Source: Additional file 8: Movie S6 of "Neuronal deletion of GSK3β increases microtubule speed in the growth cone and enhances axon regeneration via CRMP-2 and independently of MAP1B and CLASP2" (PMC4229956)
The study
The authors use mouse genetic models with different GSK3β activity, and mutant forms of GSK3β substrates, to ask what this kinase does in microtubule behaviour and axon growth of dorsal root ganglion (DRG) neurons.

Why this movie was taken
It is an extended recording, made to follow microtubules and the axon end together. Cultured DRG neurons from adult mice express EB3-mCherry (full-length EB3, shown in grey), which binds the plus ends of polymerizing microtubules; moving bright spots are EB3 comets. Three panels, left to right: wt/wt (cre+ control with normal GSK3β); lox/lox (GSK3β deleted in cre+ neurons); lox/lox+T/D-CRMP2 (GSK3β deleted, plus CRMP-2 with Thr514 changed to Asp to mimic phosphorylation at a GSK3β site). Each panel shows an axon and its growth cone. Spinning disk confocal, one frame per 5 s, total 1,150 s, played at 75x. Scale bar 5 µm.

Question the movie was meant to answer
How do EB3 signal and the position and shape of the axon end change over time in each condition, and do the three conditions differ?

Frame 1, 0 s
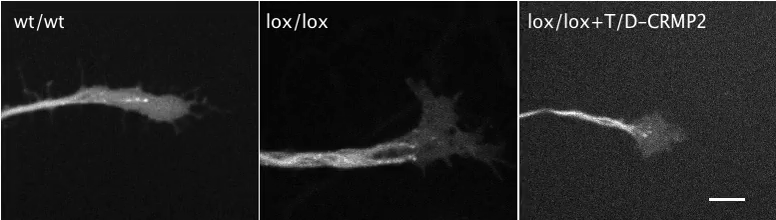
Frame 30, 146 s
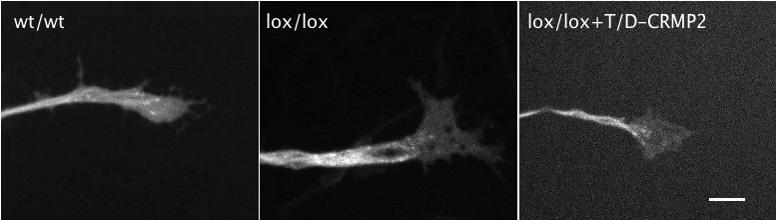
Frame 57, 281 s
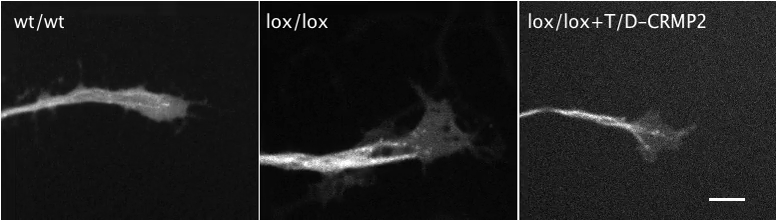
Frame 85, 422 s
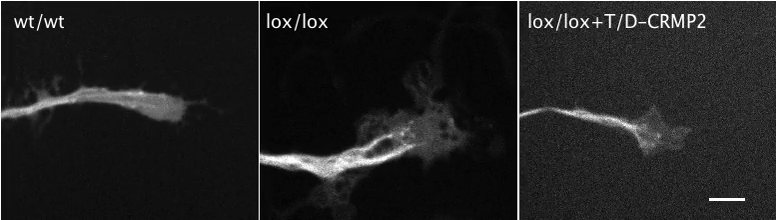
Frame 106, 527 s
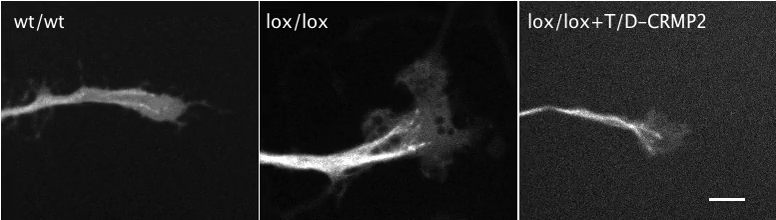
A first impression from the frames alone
Flank veils start where faint pre-existing fibres meet the shaft. Seen: a very faint, straight diagonal process joins the shaft to the cone's side branch from the first frames. The upper-flank veil emerges at that junction (about 95-161 s) and first spreads along it. Another faint line reaches the opposite flank near the second veil and the later kink. Inference: underlying neurites, retraction fibres or matrix tracks may provide adhesion sites that trigger the veils and anchor the sideways pull. A single fibre crossing beneath the shaft is possible but its path cannot be traced. This offers an external cause for the kink, apart from GSK3β loss.

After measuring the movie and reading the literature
Axon side sheets emerge where fine fibres touch
In one GSK3β-deleted nerve cell, two of three thin sheets that grew from the side of the axon began where a faint older fibre met it and spread along that fibre while the axon bent for a time, but whether the contact caused the sheets or the bend is untested.

A growing sensory axon is usually thought to be active at its tip and quiet along its shaft. In the one GSK3β-deleted axon of this movie, thin sheets of membrane emerge from the shaft's sides. The first reader proposed that they start where faint older fibres touch it.

The decisive tests cannot be run here: no fibre-free substrate, no membrane or adhesion marker, one cell. The test that could be run elsewhere went against triggering. The one scoreable neurite crossing, in Movie S3's (+/-) cell, made no sheet in 200 s, and none of five other movies repeats the event.

The fibres are real. Averaged early frames show smooth lines about 5 grey levels above background, reaching the upper shaft edge near x=100 and the lower near x=78 before the large sheets form. They may be one process bending under the shaft, though that part is hidden.

Two of three early shaft sheets begin there. The first rise on each flank falls at the contact, between frames 20 and 36, and the fronts run about 4-6 µm along the fibres. The lower is not later than the upper. Chance placement has a nominal probability of 0.01-0.035, calculated afterwards. The third sheet began within a few frames with no fibre visible and soon faded, and later sheets at the cone's lower side have none either. So contact is not necessary for a sheet to start.

The shaft also bends, by about 0.8 µm over baseline, some 50 s after the lower sheet grows, and mostly relaxes after it withdraws. These are slow traces of a single event, and the bend partly returns later without that sheet, while the cone is turning. The upper fibre moves 2.9 µm sideways beyond the sheet's reach, although a small part of the shift precedes the tip sheet. Two background fibres stay nearly still; a third, broad one wanders. This disfavours stage drift and a fixed matrix track. A neighbouring neurite is likeliest, by resemblance to Movie S3, but no comets were resolved in it.

What is seen is coincidence in place, spreading along the fibre, and movement. Adhesion, pulling and triggering are inferred, and nothing here separates an external cause from GSK3β loss.

The paper uses this movie for axon growth; the passages and figures examined, including Figure S3, do not mention fibres, sheets or the bend. PMC5478281 shows axon shafts adhering to and pulling neighbours, including by thin side protrusions. What remains new is broad sheets starting at a fibre contact, in one cell. The practical caution is that this example cone's turn may owe something to a neighbouring fibre.

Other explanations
1) A general burst of shaft protrusion at about 100-150 s, with fibres only stabilising or guiding it (about 0.35). For: three flank sheets start within about 5-10 frames, one off-fibre. Against: the two large lasting ones sit on fibres. This cannot be separated from triggering here.
2) The lines are this neuron's own older branches or retraction residue (about 0.2). For: Movie S5 lox/lox leaves faint lacy residue. Against: smooth, long, looped lines that move like cables.
3) Fixed matrix track or scratch (about 0.05). Against: up to 2.9 µm displacement.
4) Chance coincidence of sites (about 0.1): nominal p 0.009-0.035, but post hoc and one cell.
5) Imaging artefact or drift (<0.03). Against: y=50 control and left arc nearly still, no jumps; one control fibre wandered.
6) Kink from the cone turning upward. For: the distal shaft rises at the same time and the kink partly returns without a lower sheet. Against: most of it relaxes as the lower sheet withdraws while the turn continues. Both may contribute.
Items 2, 4 and 6 overlap with others, so these do not sum to one.

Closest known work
Nearest: PMC5478281 (opened, passages). Olfactory axon shafts adhere, zipper and deflect one another under tension, and thin dynamic lateral protrusions from shafts attach to nearby axons and pull on them. Same: shaft protrusions engaging and moving a neighbour. Left as new: broad sheets beginning at an existing fibre contact and running along it, in one adult GSK3β-null DRG axon.
PMC10497540 (opened, passages): cell protrusions spread on and coil around fibres, including Schwann processes on DRG axons. Same: protrusions follow fibres. Differs: not axon-shaft sheets.
PMC4624864 (not opened; abstract opening only): traction by DRG growth cones.
PMC4167701 (not opened; abstract opening only): filopodia adhesions and lamellipodia in fibroblasts.

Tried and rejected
One exactly straight fibre: rejected (joint rms 2.5 px, cubic 1.4, offset about 20 px); a bent crossing stays open. Moving comets inside the faint S6 fibres: no clear streaks, too dim to exclude, so neurite identity is unconfirmed. First kink measure (threshold 70) could include sheet brightness, so repeated at 110-170. Front tracking on the vertical fibre failed. Late fits of the left arcs and top arc jumped to another edge and are not used; the right fibre at y=20 was too broad to be a good control. Flank-change counts in Movie S3 WT rise from 334 to 729-789 px but mix moving microtubules and bundle shape, so they are read neither for nor against.

